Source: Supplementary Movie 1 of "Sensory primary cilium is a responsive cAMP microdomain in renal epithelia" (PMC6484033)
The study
The authors use cultured pig kidney epithelial cells (LL-CPK1), with or without knockdown of the vasopressin receptor V2R, and follow cAMP in single living cells under drugs or fluid flow.

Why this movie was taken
It tests the hormone vasopressin (10 µM), added to a single cell at 50 s. The cell is probably a scrambled-shRNA control, as the text cites the movie with that group, but the caption does not say. It carries the cilium-targeted sensor 5HT6-mCherry-cADDis and is imaged from the side, so the cilium and the cell body are in view together. Left: mCherry (red), a reference that does not respond to cAMP. Middle: 1/cADDis (green), inverted so that brighter means more cAMP. Right: mCherry/cADDis ratio, the cAMP readout; colour bar from black (low) through blue and green to yellow (high). Printed clock 0 to 445 s; stated capture rate 0.8 frames per second. No scale bar visible.

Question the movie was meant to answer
Does cAMP change in the cilium, in the cell body, in both or in neither after vasopressin is added, and when?

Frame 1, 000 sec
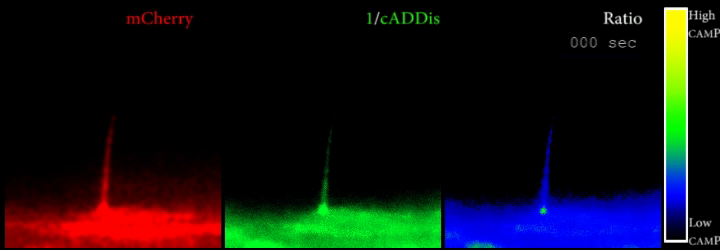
A kidney epithelial cell extends a single primary cilium, a microtubule-cored antenna, from its apical surface into what would be the tubule lumen. The ciliary membrane is continuous with the plasma membrane, but a transition zone at the base restricts exchange, so the cilium could hold its own cAMP level. In the kidney, vasopressin activates V2R, which works through Gs to stimulate adenylyl cyclase; the cAMP produced activates PKA and promotes water reabsorption, while phosphodiesterases degrade it. V2R has been reported in cilia as well as on the cell body, so the hormone could raise cAMP in either compartment.

The cell is now unstimulated, 50 s before vasopressin. The 5HT6-targeted sensor fills the cilium, but mCherry shows plenty in the cell body too, so both compartments can be read. The ratio is low along the shaft and in most of the cell body, consistent with little resting cAMP, though comparing their absolute levels is risky where the thin cilium gives a weak signal. One small spot at the ciliary base reads mid-scale. It may be a local cAMP pool near the basal body, where PKA and cyclases are known to gather in other cells, but trapped or quenched sensor could look the same.

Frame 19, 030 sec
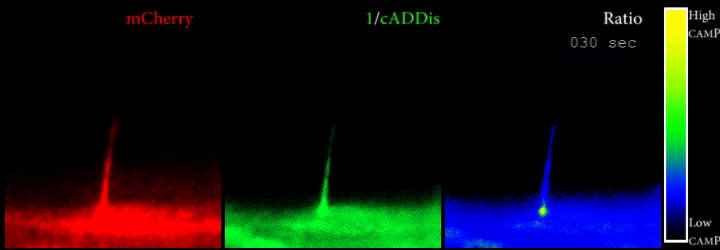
Before any hormone arrives, the ciliary base is already changing. The spot near the basal body climbs from about 0.4 to 0.7 of the ratio range over these 30 s and enlarges slightly, while the shaft and most of the cell body stay low. Because vasopressin is not added until 50 s, V2R activation by the added hormone cannot explain this rise.

If the rise is real cAMP, local cyclase activity is probably outpacing phosphodiesterases at the base, and the signal is not visibly spreading through the cytoplasm. Two other causes are plausible. The lower shaft brightens at the same time in both mCherry and 1/cADDis, as it would if the cilium were moving into the focal plane, and its ratio edges up slightly with that brightness, so the reading of a small structure is not fully independent of how much sensor is in focus. Alternatively, sensor held at the base may be bleaching or quenched by acidity, which would dim cADDis and mimic cAMP. mCherry at the base is already at the display limit, so these frames cannot separate the three.

The base therefore has a drifting baseline, and a further rise there after 50 s would be weak evidence of a vasopressin response. The cell body gives the steadier comparison.

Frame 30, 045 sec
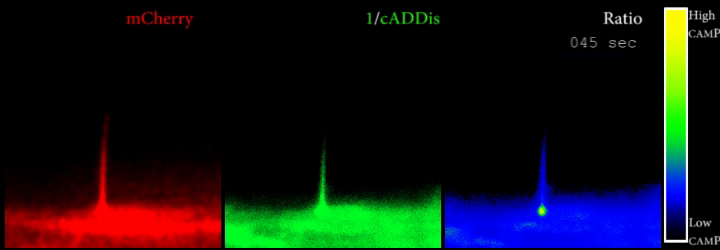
The cilium pivots from a clear tilt to nearly upright over these 15 s, while its base stays anchored at the apical surface. Primary cilia of this type generally lack the motor machinery for active beating, so the shaft is probably being moved passively by fluid shifting over the cell, perhaps as the addition is prepared. That matters because fluid movement is itself a stimulus in this study, yet the shaft ratio stays low as the cilium swings, so there is no visible ciliary cAMP response to it.

The base has stopped climbing visibly and holds near the top of the ratio range. This could mean that cAMP production and breakdown have balanced there, but the reading is too close to the scale's limit to be sure. The cell body brightens in 1/cADDis by 45 s without a matching rise in ratio, so changing focus or sensor thickness explains it better than cAMP. Just before vasopressin, both the shaft and most of the cell body still read low.

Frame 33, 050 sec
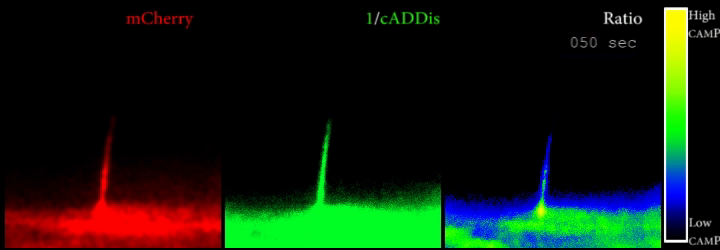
The cell body and the cilium both shift to a higher cAMP reading as vasopressin is added. The cytoplasm near the cilium more than doubles, from about 0.2 to just over 0.4 of the ratio scale, in patches. The core of the lower and middle shaft about doubles too, from a lower start, although mCherry in the lower shaft does not brighten, so more sensor in focus does not explain that part. The distal shaft stays low. The base widens and moves nearer the top of the scale, but its earlier drift makes that weak evidence.

V2R, Gs and adenylyl cyclase could drive such a rise. The change arrives between one image and the next, about 6 s apart, so a ramp of a few seconds would not be resolved, though hormone mixing, cAMP build-up and sensor response usually take seconds to tens of seconds. The cilium tilts again and cell-body mCherry dims slightly, so the addition may also have moved fluid and shifted focus. The 1/cADDis panel brightens strongly right to the tip while tip mCherry is steady and the tip ratio barely moves; these do not agree, so that panel's brightness was probably rescaled and should not be read as ciliary cAMP.

A sustained rise would favour real cAMP. This step cannot show which compartment responds first.

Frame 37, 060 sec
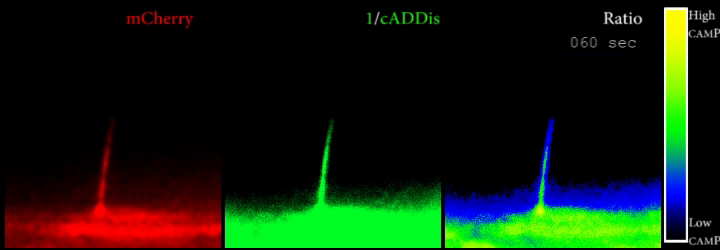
The cell body's cAMP reading keeps rising in the 10 s after vasopressin. The patchy cytoplasm becomes more even and moves just above mid-scale near the cilium, to almost 0.6. mCherry in the cell body does not brighten to match and looks slightly dimmer, which suggests that cADDis is falling, as cAMP binding would cause, although the 1/cADDis panel is saturated there and cannot show it. The step at 50 s has held and grown, which favours real production by V2R, Gs and adenylyl cyclase outrunning phosphodiesterases, though a slow pH or focus change remains possible.

The cilium rises as well: the signal in its core becomes more continuous and reaches further up the shaft, and even the distal part doubles, though it still reads low. mCherry in the lower shaft falls during this rise, so extra sensor in focus cannot produce it. This is good evidence for some real ciliary cAMP, either made in the cilium or entering from the cell body, although blur from the bright cell could add to the lowest part. The base spot does not climb further, so it is not visibly following the cytoplasm and does not look like the source of its rise.

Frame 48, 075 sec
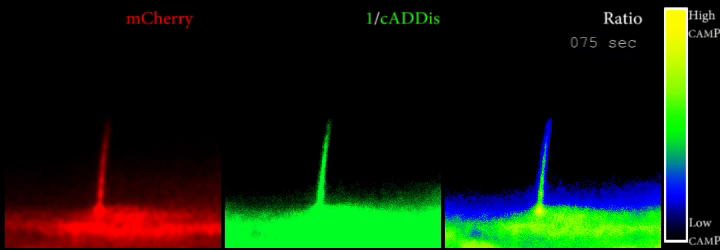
The cell body's fast rise has levelled off. The cytoplasm near the cilium stays a little above mid-scale from 60 s onward and mCherry is steady, so the elevated reading has outlasted the disturbance at addition. That strengthens the case for real cAMP, with cyclase output now probably near balance with phosphodiesterase breakdown, although a lasting focus or pH shift is not excluded. The 75 s image repeats the 65 s one, so the plateau is securely followed only to 70 s.

The cilium edges upward a little further. Its lower shaft reaches about half scale by 65-70 s, roughly three times its level before hormone at similar mCherry brightness, and the distal part, though still low, is also more than twice its starting level. A gain along the whole length supports real ciliary cAMP rather than blur from the base alone. The reading still falls toward the tip. That profile could reflect cAMP entering from the cell body, but the shaft's signal also thins distally, so local production is not ruled out. The base spot stays in the upper part of the scale.

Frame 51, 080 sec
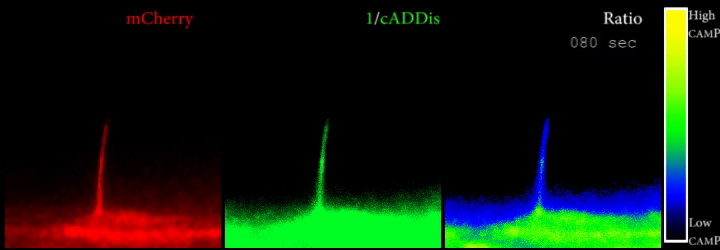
The cilium's cAMP reading collapses in a single step, and the cell body's dips with it. The lower shaft falls from about half scale to 0.2, with faint traces left mid-shaft; the base spot drops from 0.8 to 0.6; and the cytoplasm near the cilium slips from just above mid-scale to mid-scale.

Ciliary phosphodiesterases or cAMP escape could lower the shaft, but a simultaneous fall in shaft, base and cytoplasm fits a change of focal plane better: mCherry shows the cilium suddenly thinner and sharper, and its basal bulge fades. mCherry in the middle shaft is no dimmer, however, so a true partial loss of ciliary cAMP cannot be dismissed. Even now the middle and distal shaft read higher than they did before hormone at similar mCherry brightness, so the ciliary rise has shrunk rather than vanished.

The cell body keeps most of its gain through the shift, so its rise, probably driven by V2R and adenylyl cyclase, is the firmer response.

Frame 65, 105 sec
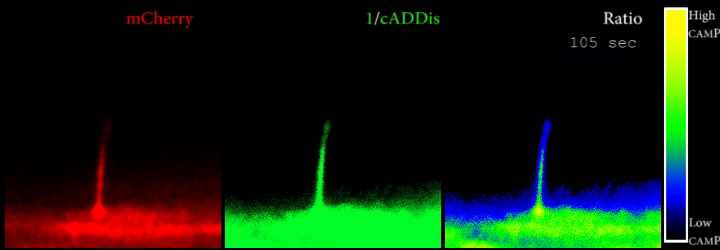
The cilium's cAMP reading recovers. The lower shaft stays low at 90 s, rises modestly at 95 s and reaches about 0.4 of the scale by 105 s along the core of its lower and middle parts, while the tip stays low. The base follows the same sequence and ends near 0.8. The low image at 100 s is a repeat of the 90 s one, so there is no evidence that ciliary cAMP reversed within seconds; the distinct images show one climb over about 15 s.

That is a reasonable pace for cAMP made in the cilium or entering from the cell body. mCherry in the shaft changes little overall, so extra sensor does not explain the whole climb. Focus or tilt remains possible, because the basal bulge in mCherry returns with the high reading and the distal shaft changes shape. Loss of cAMP at 80 s and its restoration, or a transient focus shift, would both fit.

The cell body stays near or slightly above mid-scale throughout, so cyclase output, probably driven by V2R, still appears to roughly match phosphodiesterase breakdown 55 s after vasopressin.

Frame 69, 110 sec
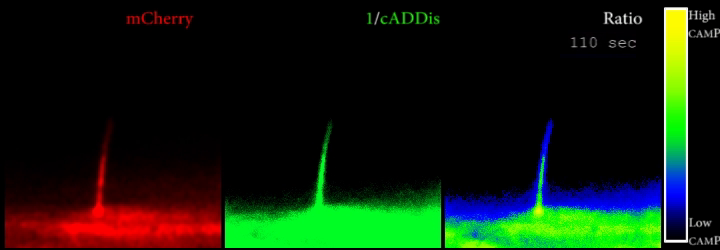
The cilium holds its raised cAMP reading for another 5 s, with the core of the lower and middle shaft near 0.4 of the scale, the base near 0.8 and the tip low. The cilium tilts a little further, and in mCherry its shaft looks thinner and its basal bulge smaller. A similar thinning at 80 s came with a collapse of the ratio, but this one does not, so sharper focus alone does not always lower the reading. That modestly favours some real ciliary cAMP, although 5 s is too short to settle it.

If the rise is real, the cAMP could be made by ciliary cyclase or enter from the cell body; the unchanged base-to-tip profile does not distinguish these. The cell body stays slightly above mid-scale near the cilium with only patchy fluctuation 60 s after vasopressin, so its elevated cAMP is probably still being sustained by continuing synthesis.

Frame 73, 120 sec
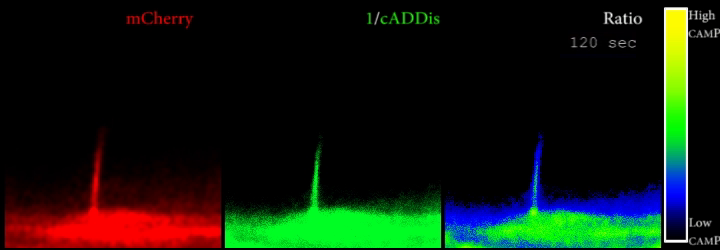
The cell body loses part of its raised cAMP reading in one step, and the cilium and base fall with it. The cytoplasm near the cilium drops from just above mid-scale to about 0.43, with more low patches away from the cilium; the core of the lower and middle shaft slips to a broken, lower signal; and the base drops from about 0.8 to 0.6.

Phosphodiesterases catching up with cyclase, or early receptor desensitisation, could lower cAMP everywhere. However, the view has clearly changed too: the whole cell steps sideways, the cilium looks shorter and more upright, the basal bulge fades, and cell-body mCherry brightens and looks domed. A shift of focus or position, perhaps with images left out, explains a simultaneous step in every compartment better than breakdown would. How much of the fall is real cAMP loss cannot be told.

Seventy seconds after vasopressin, the cytoplasm still reads more than twice its level before hormone, and the shaft is still above its own starting level at similar mCherry brightness. Both are consistent with continuing V2R-driven synthesis, at a lower reading than before.

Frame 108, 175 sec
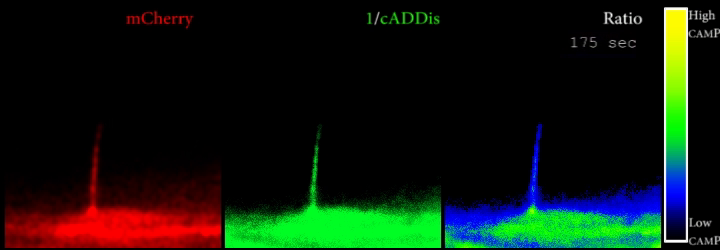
The cilium gradually gives up much of what remained of its raised cAMP reading, while the cell body largely keeps its own. The lower and middle shaft hold a broken core until about 150 s, then fade by 165-175 s to faint traces; the tip stays low. Unlike the steps at 80 and 120 s, this decline takes 10-20 s, a pace at which phosphodiesterase breakdown or escape into the cell could plausibly lower ciliary cAMP. However, mCherry in the shaft dims in parallel, and a reading that follows sensor brightness is better explained by the shaft leaving focus or by reference bleaching. The shaft still reads above its level before hormone at comparable mCherry brightness, so a small ciliary rise may persist 125 s after vasopressin beneath these swings.

The base stays above the cytoplasm, at about 0.6, without following the shaft down, so the two are not simply coupled. The cytoplasm near the cilium is steady just below mid-scale, with lower patches toward its edges, despite slightly dimmer mCherry. Continuing V2R-driven synthesis against breakdown probably sustains it, making the cell body the more convincing responding compartment.

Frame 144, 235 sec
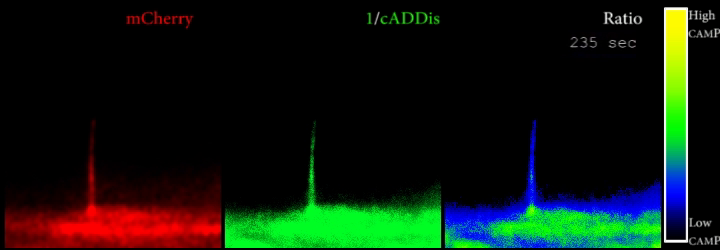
The cell body keeps its elevated cAMP reading to 185 s after vasopressin, while the cilium goes through another temporary rise. Its lower and middle shaft climb to about 0.3 of the scale by 185-195 s, hold until about 205 s, then fade by 225 s, with only a faint mid-shaft trace at 235 s.

A burst of ciliary cAMP cleared by phosphodiesterase or escape could have this time course. However, mCherry in the lower shaft strengthens and dims in step with the ratio, while the tip changes little. A true ratio should not follow the amount of sensor in view, so the shaft moving through the focal plane as the cilium tilts and straightens explains the swing better. The same link at 150-175 s weakens the case that the earlier slow fade was cAMP loss.

The cytoplasm is steady just below mid-scale, with patchy lower edges, so synthesis probably still offsets breakdown. In other cells, internalised V2R can keep signalling through Gs [PMC10586804], one possible reason for such persistence, but receptors are not visible here. The base stays above the cytoplasm.

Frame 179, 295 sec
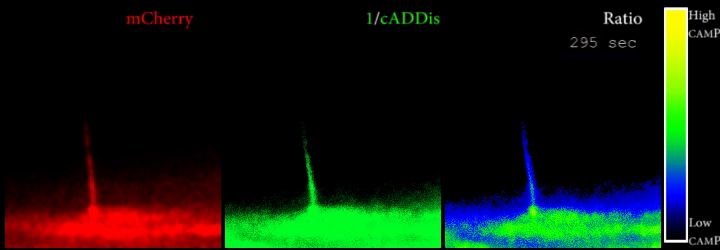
The cell body holds its elevated cAMP reading to 245 s after vasopressin, while the cilium stays fairly low for most of this minute. The cytoplasm near the cilium is steady just below mid-scale, with lower patches toward one edge, and its mCherry brightens from 260 s without a matching ratio rise, so that brightening is probably refocusing. Synthesis, probably V2R-driven, still appears to offset phosphodiesterase breakdown.

The cilium pivots about its anchored base, from a slight lean through upright at 265 s to a clear opposite lean by 290 s, most likely pushed passively by fluid. Its ratio does not rise with this swing; it flickers between about 0.2 and 0.25 of the scale along with shaft mCherry. Only at 295 s does a thin core of the lower and middle shaft reach about 0.3, as mCherry there brightens, too late to judge as a ciliary response. Some images recur: 255 s repeats the 240 s image and 285 s repeats 270 s, so small reversals of tilt or ratio between them are not events. The base stays above the cytoplasm.

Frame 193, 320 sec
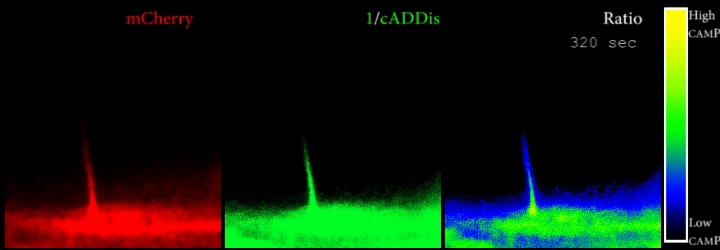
The cilium shows another rise in its cAMP reading, graded from the base upward. The faint core seen at 295 s barely changes by 300 s, strengthens in the lower shaft at 305 s, and by 320 s is a continuous streak, a little under mid-scale, that merges with a base again in the upper part of the scale. The tip stays low.

A climb over about 20 s is a plausible pace for cAMP entering from the cell body or made in the lower cilium. mCherry in the lower shaft is stronger than it was at 290 s and fades at the tip, as in the 185-195 s rise. The cilium also leans further at 305 s, when mCherry shows about twice the tilt of 1/cADDis, so the 305 s ratio is unreliable, and the 315 s image merely repeats it. Movement through focus therefore remains a likely contributor unless the rise persists.

The cytoplasm near the cilium is steady just below mid-scale, with low patches deeper in the cell, 270 s after vasopressin, so synthesis probably still matches phosphodiesterase breakdown there.

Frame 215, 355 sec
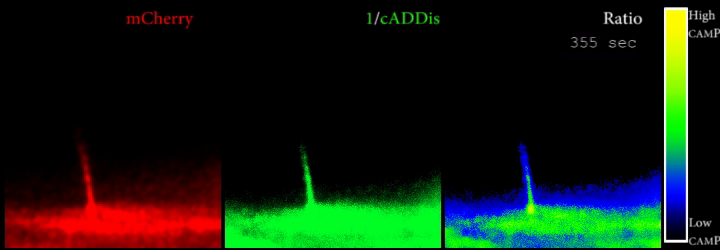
The cilium now keeps its raised cAMP reading for 35 s, the steadiest phase so far, though below its level at 60-75 s. The core of the lower and middle shaft stays a little under mid-scale, with only small flickers, and the base in the upper part of the scale; the tip stays low. The shaft leans further by 325-340 s and returns toward upright by 355 s without a collapse in ratio, so tilt alone does not set the reading. However, mCherry also remains strong in the lower shaft and faint at the tip, so a stable focal position could sustain the pattern. At similar mCherry brightness the lower shaft read less than half as much before hormone, which supports some real ciliary cAMP.

The rise above the preceding minute need not mean new synthesis, because shaft mCherry is also brighter now. If it is real, slow entry through the transition zone or a shift in local synthesis or breakdown could cause it; the cytoplasm near the cilium is not rising. The cell body stays just below mid-scale 305 s after vasopressin, still the more secure response.

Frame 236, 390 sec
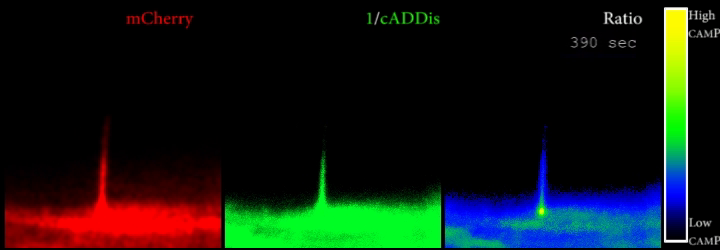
The cell body appears to lose much of its elevated cAMP reading at 390 s, but this is probably not a cellular event. The cytoplasm near the cilium is steady just below mid-scale through 385 s, then reads about 0.3 in the next image. The cilium's high phase weakens slightly before that, its core thinner and broken by 380-385 s. The 365 and 370 s images repeat those of 350 and 355 s, so they add no evidence of persistence.

Everything else changes in the same step. The cell, which had drifted steadily sideways since the addition, snaps back to where it stood at 45-50 s; the cilium goes from leaning to upright, as at 45 s; the base spot regains its small, sharp shape from then; and the image grain becomes as smooth as it was before hormone. The cell's texture also matches the 45 s image better than the 385 s one.

Phosphodiesterase clearance would not move the cell back or restore its earlier grain. The likeliest reading is that this image was taken near the addition and appears out of order; an abrupt refocus or stage move is the alternative. If so, the plateau is followed to 385 s without a collapse. The reading, between the 45 and 50 s levels in both cytoplasm and lower shaft, may be an early point in the rise of both.

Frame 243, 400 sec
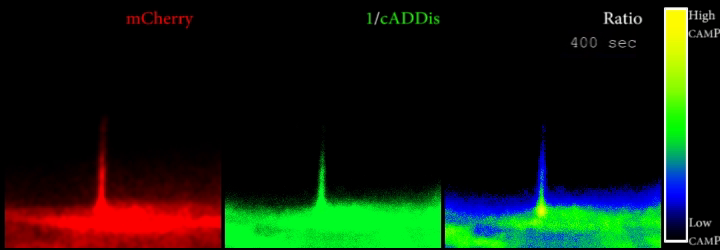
The cell body's cAMP reading steps back up, from about 0.3 to 0.44 near the cilium by 395 s, and holds at 400 s. The lower shaft rises with it, to about a third of the scale, and the base spot widens and moves toward the top, while the upper shaft and tip stay low.

This does not look like recovery of the plateau seen up to 385 s. The cell remains in the position it held around the addition, the cilium is nearly upright as at 45 s, and the widening base and patchy, high cytoplasm reproduce the change first seen at 50 s. mCherry is almost unchanged across the step, so more sensor in focus does not explain it. These images were probably also taken near the addition and appear out of order, although a return of the cell to its earlier position cannot be fully excluded.

On that reading, the 390-400 s images catch V2R-driven onset in finer steps: cytoplasm and lower shaft pass through an intermediate level together, with no sign that one leads. That would make the rise at 50 s less abrupt than it seemed and favour real cAMP production. It would not show a second burst, and it would say nothing about the cell six minutes after hormone.

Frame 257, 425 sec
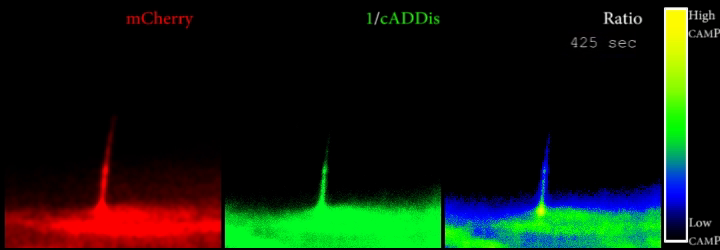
The cell body shows little change in its cAMP reading over these images. The cytoplasm near the cilium stays just below mid-scale, with low patches deeper in the cell, and mCherry is broadly steady. The cell still sits where it did around the addition, not where it had drifted by 385 s, and its texture still matches the 45-50 s images better. The images are therefore probably from near the addition and cannot be used to show that synthesis still offsets breakdown 375 s after vasopressin. The 415 s image is a repeat of 400 s.

The cilium keeps a modest core in its lower shaft, with a low tip. From 420 s it leans about its anchored base, from upright toward the tilt it had at 50 s, probably pushed by fluid, and the core narrows and breaks up without collapsing. By 425 s, mCherry brightens at one point along the shaft, where the ratio shows only a small speck. That could be a local bulge or sensor cluster, or where the tilted shaft crosses focus, so it is weak evidence of a cAMP hotspot. The base stays near the top of the scale but shrinks slightly.

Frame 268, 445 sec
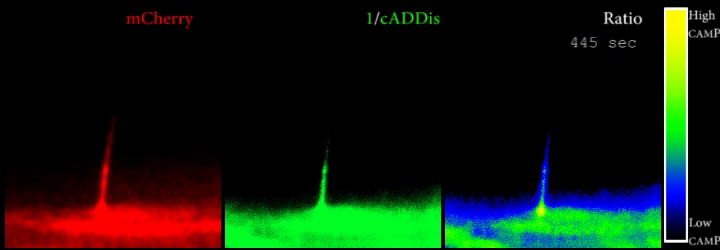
The cell body's raised cAMP reading at the end of the movie cannot be taken as a late response. The 430 s image shows the same mCherry and ratio pictures as the 50 s image, down to the grain, with only the 1/cADDis panel displayed at a different brightness. The 445 s image repeats 425 s. With the cell also back in its position from the addition, the images from 390 s on are best read as taken near vasopressin addition, out of order. The plateau is therefore securely followed only to 385 s, 335 s after hormone, where continuing V2R-driven synthesis against phosphodiesterase breakdown remains the likeliest cause.

The cilium keeps a modest lower-shaft core, slightly fuller at 430 s, under a low tip. As it moves more upright by 435 s, the mid-shaft speck and its mCherry bright point fade together, favouring a focus crossing over a cAMP hotspot. The mismatch between the two copies of one image also shows that 1/cADDis brightness was rescaled between parts of the movie, so the ratio is the only panel worth comparing across time.

Overall, the cell body gives the clearer response, appearing at addition and growing within 10 s. The cilium rises in the same images and most strongly at 60-75 s, but its later swings follow mCherry brightness and focus.

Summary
In kidney epithelium, vasopressin binding V2R activates Gs and adenylyl cyclase, while phosphodiesterases remove the cAMP produced. The primary cilium could keep a separate pool behind its transition zone.

Before hormone, the shaft and most of the cell body read low, but a spot at the ciliary base rose from 0 to 30 s as the shaft came into better focus. At 50 s the cytoplasm near the cilium rose from about 0.2 to 0.43 of the ratio scale, reached 0.57 by 60 s, stepped down to 0.43 at 120 s when the view shifted, and stayed there to 385 s. Continued V2R-driven synthesis balancing breakdown is the likely cause, although V2R's role was not tested here.

The cilium rose in the same images, most strongly at 60-75 s, when its lower shaft reached about three times its starting level without brighter mCherry. It fell at 80 s, recovered by 105 s and then fluctuated with mCherry brightness, including a steady phase at 320-355 s. The cilium pivoted about its base, probably pushed by fluid.

The time order is not fully reliable. Several images recur, and those from 390 s on show the cell back in its 45-50 s position; the 430 s mCherry and ratio pictures are the 50 s ones. The apparent fall at 390 s is therefore probably an out-of-order image from near the addition, not a loss of cAMP.

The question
Both compartments most likely increase, with the cell body the firmer case. The cell-body rise is first seen at 50 s, is complete by 60 s, and at 355 s is still more than twice the starting level. In the companion flow movie the cell-body ratio does not rise, so fluid movement alone is a poor explanation; in the forskolin movies cell-body rises also arrive in abrupt steps, so abruptness alone does not argue against cAMP.

A ciliary rise is supported but less certain. At similar mCherry brightness, the lower and middle shaft read about two to three times higher at 60-75 s, and about double later, than before hormone. Blur from the bright cell and unequal focus between the two fluorophores could contribute, and the later ups and downs should not be read as cAMP dynamics. Neither compartment visibly leads: both are already up in the 50 s image, and images are about 6 s apart. One cell without a vehicle control cannot establish cause.

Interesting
The ciliary base brightened in the ratio before hormone and was often the highest-reading site afterwards. It may hold a local cAMP pool near the basal body, bleached or acid-quenched sensor, or simply more sensor in focus. A base spot in the companion flow movie was steady at rest, so the drift is not general. Confidence in the change is high, in real cAMP low. A cAMP-insensitive cADDis mutant, a pH sensor and a centrosomal marker would test this.

The cell body kept most of its rise for over five minutes after vasopressin, apart from the step down at 120 s. Persistent receptor signalling, perhaps from endosomes as known for V2R elsewhere [PMC10586804], or slow breakdown could sustain it. Confidence is moderate. Hormone washout, a V2R antagonist, endocytosis block and phosphodiesterase inhibition would separate these.

If the images at 390-400 s belong near the addition, they catch the rise part-way, with cytoplasm and lower shaft climbing together. This could mean fast exchange across the ciliary base or parallel synthesis in both. Confidence is low. The original image times, faster imaging of both channels together, and cAMP generated by light in only one compartment would test it.

